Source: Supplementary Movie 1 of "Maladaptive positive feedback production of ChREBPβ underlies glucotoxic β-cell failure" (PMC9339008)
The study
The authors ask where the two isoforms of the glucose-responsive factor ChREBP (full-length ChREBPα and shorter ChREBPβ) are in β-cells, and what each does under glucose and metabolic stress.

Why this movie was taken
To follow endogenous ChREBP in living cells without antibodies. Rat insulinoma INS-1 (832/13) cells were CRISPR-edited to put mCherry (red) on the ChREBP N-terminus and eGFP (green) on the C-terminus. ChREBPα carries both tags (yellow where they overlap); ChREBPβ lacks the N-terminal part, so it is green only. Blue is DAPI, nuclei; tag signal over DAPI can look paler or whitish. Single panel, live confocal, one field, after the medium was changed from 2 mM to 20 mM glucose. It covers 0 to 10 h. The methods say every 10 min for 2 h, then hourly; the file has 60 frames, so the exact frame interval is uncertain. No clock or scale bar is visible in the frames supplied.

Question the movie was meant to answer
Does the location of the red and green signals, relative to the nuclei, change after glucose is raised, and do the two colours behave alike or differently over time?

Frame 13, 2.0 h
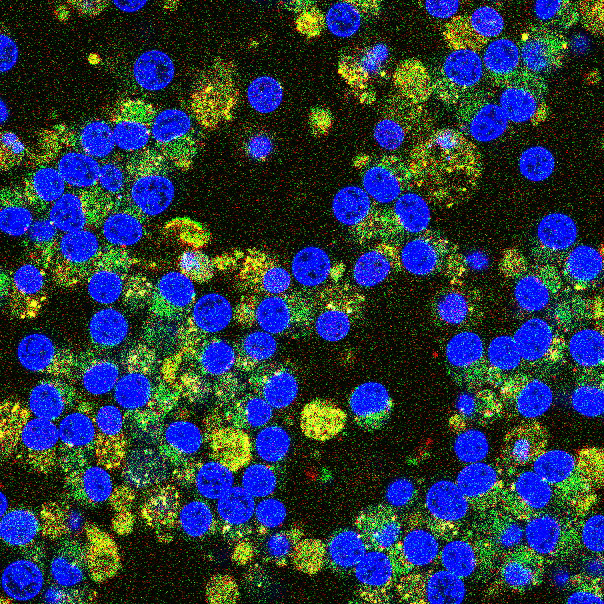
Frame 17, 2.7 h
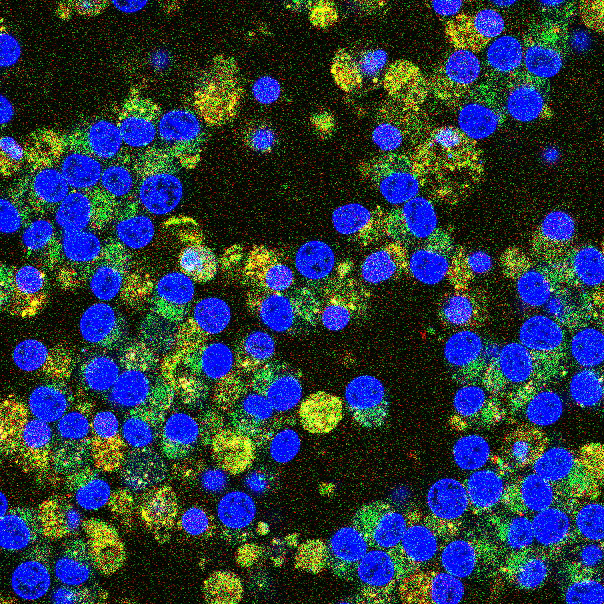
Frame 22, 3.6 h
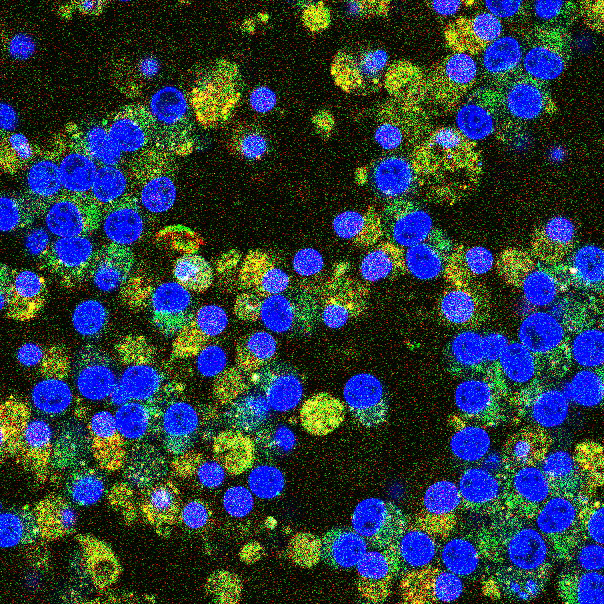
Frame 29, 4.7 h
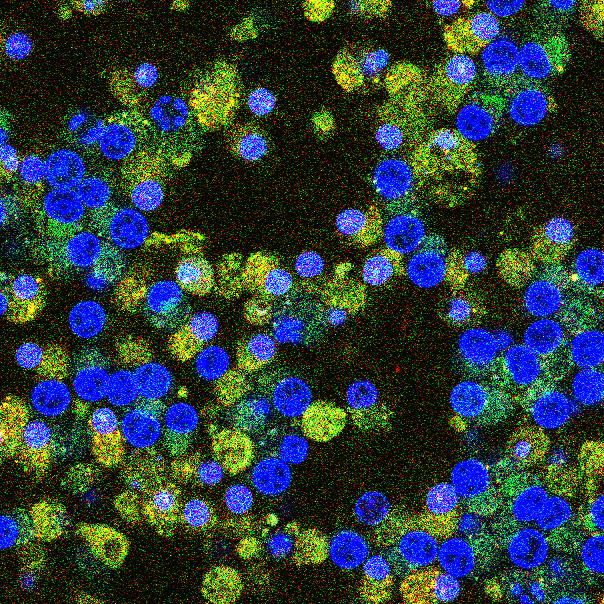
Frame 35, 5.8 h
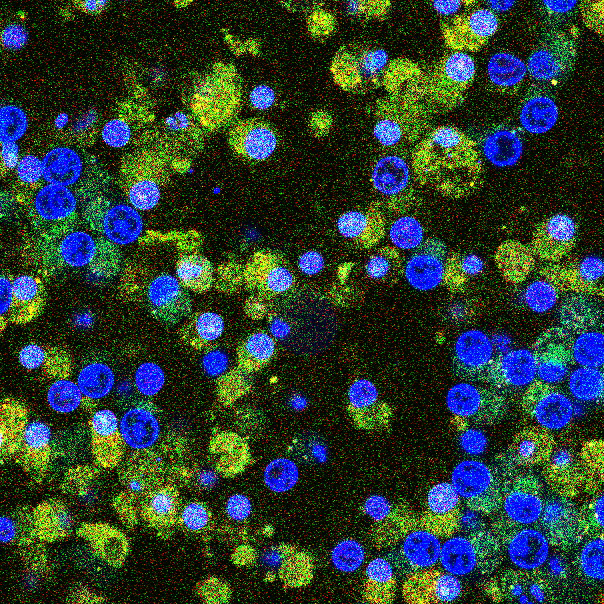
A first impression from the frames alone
Nuclei admit both tags when they contract, not at a shared time after the glucose step. Seen: large nuclei stay nearly tag-free for hours. A nucleus shrinks to about three quarters of its diameter in one to three frames, then mCherry and eGFP rise over it and keep rising. The time of entry differs by hours between neighbours. Known: metabolite-driven ChREBPα entry should not require nuclear collapse. Inference: loss of the nuclear barrier, or a stress-linked optical change, explains the late nuclear signal better than coordinated glucose-driven import. This bears directly on how the movie is read.

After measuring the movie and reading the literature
Most nuclei fill with tag as they shrink
In this one movie, 42 of 57 analysable nuclei began to show the red tag within about ten minutes of shrinking sharply, at times scattered over some seven hours, which looks more like cells failing one by one than a shared response to sugar, though cell death itself was not tested.

What is missing comes first. No permeability dye, caspase marker, untagged line, no-DAPI run or 2 mM movie was supplied, so cell death, barrier failure and their cause are untested. Everything below is one field in one movie.

The timing is clear. Of 66 nuclei that contracted, 57 could be scored for red onset, and 42 of those began within one frame of their own contraction. Nine began two to seven frames earlier, one much later and five never crossed threshold. My filter removed nine nuclei that were already red or lacked data; if all count against, the figure is 42 of 66. Onset has an interquartile spread of 21 frames about the glucose step and one about own contraction; shuffling gives 24. At frame 29, 26 of 29 contracted nuclei are red-positive and 0 of 31 large ones.

The rule weakens late. At frame 43, four of the seven remaining large nuclei are positive. Several have cleared chromatin and shrink shortly after, but one stays large and bright. Contraction is therefore better read as a companion of an earlier failure than as its cause.

Around contraction, perinuclear blue and green fall, and cytoplasm in viewed cells turns from granular to diffuse. I infer failing cells whose nuclear barrier is lost. The first reader's barrier idea is only part of it: red around each nucleus about triples over the next 40 frames, with neighbours contributing, and a debris speck brightens too. A leaking cell should not make new protein, so autofluorescence or photoproducts probably add signal. DAPI photoconversion is known, but most uncontracted DAPI-bright nuclei stay dark in the same scans. Time-dependent gain does not explain the step, as early and late nuclei reach similar red at equal lag. The early green rise may partly be concentrated baseline.

The paper cites this movie for rapid entry, and Fig. 2e plots about 85% red-positive nuclei at 30 min. By my threshold, 3 of 70 nuclei are positive at about 0.5 h and 11 of 78 at about 2 h. The clock is uncertain, but alignment to own contraction does not depend on it. Fig. 2f shows full-sized positive nuclei elsewhere, so the published result may rest on other data; Supplementary Fig. 8 was not available.

The nearest paper opened follows nuclear area and dye entry in dying neurons, where the two separate. What remains new is the coincidence here and its consequence for reading this movie.

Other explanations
(1) Coordinated glucose-driven import in this field (0.07). Against: 3/70 nuclei red-positive at frame 4 and 11/78 at frame 13; 21-frame spread. For: Fig. 2f shows full-sized positive nuclei in other fields; late large positives here are few (4/7, frame 43).
(2) Autofluorescence or photoconverted DAPI with no real tag entry (0.3, overlaps the main explanation). For: hours-long rise in nucleus and cytoplasm, brightening debris speck, R-B and G-B texture correlations 0.31 and 0.37 in 47 contracted nuclei; DAPI can emit green and red after violet light. Against photoconversion alone: most uncontracted DAPI-bright nuclei stay dark in the same scans; first step larger in red (+35) than green (+24) by +3; cytoplasm rises too. Not excluded, since DAPI is saturated and no untagged line is supplied.
(3) Bleed-through, codec or gain drift (0.05). Core blue is about 230 before and after while red goes 2 to 92. A zero signal cannot reveal multiplicative gain, and the speck and background (14 to 20) do rise; but nuclei collapsing early and late reach similar red at the same lag (+8 to +12: about 62 near frame 15, 54 near frame 35, 69 near frame 46), so time-dependent gain does not make the step.
(4) Focus shift (0.05): real for some tracks, but many nuclei keep the new size for hours.
(5) Shrinkage by itself opens an intact envelope (0.08): 9 of 57 fill before shrinking, favouring a shared earlier failure.
Why cells fail (glucose, DAPI plus violet light, medium change) cannot be told.

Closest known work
Nearest opened: PMC3599614, longitudinal Hoechst/PI imaging of neurons. Same: nuclear size and barrier readout followed in the same cells. Differs: staurosporine shrank nuclei to 41% of area while PI-negative, and PI uptake elsewhere came without area change; here shrinkage and signal coincide in 42 of 57. PMC5206745 (opened): calpain breaks nuclear pores in dying motor neurons; known kind of barrier failure, fixed tissue, no ChREBP. PMC6392149 (opened): Hoechst/DAPI photoconversion gives false GFP signal; not tied to contraction. PMC11468280 (opened): Hoechst and light effects on live cells. PMC4496231 (abstract only): DAPI exclusion as viability test. PMC9339008 (source, opened): same movie, read as glucose-driven entry. Left as new: only the link between ChREBP-tag signal and individual nuclear collapse in this movie, and its bearing on how the movie is read; searches were of titles and abstracts and not exhaustive.

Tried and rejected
No-entry contractions as a second death mode: rejected, identity switches and focus loss. Bright debris as a constant standard: failed; it brightens in both colours, which counts against a stable-tag reading. Cell-free boxes: one fell 34 to 26 as debris passed, so they are weak gain controls. Whole-cell budget: only supportive, since neighbours contribute. Edge halo as proxy for saturated DAPI: flat at +2 px (27.9, 30.9, 27.6 at +5, +15, +30), weakly against growing DAPI. Dark large nuclei as proof against multiplicative gain: withdrawn; equal-lag comparison of early and late nuclei used in its place. Onset-first test without the pre-contraction filter: not run.

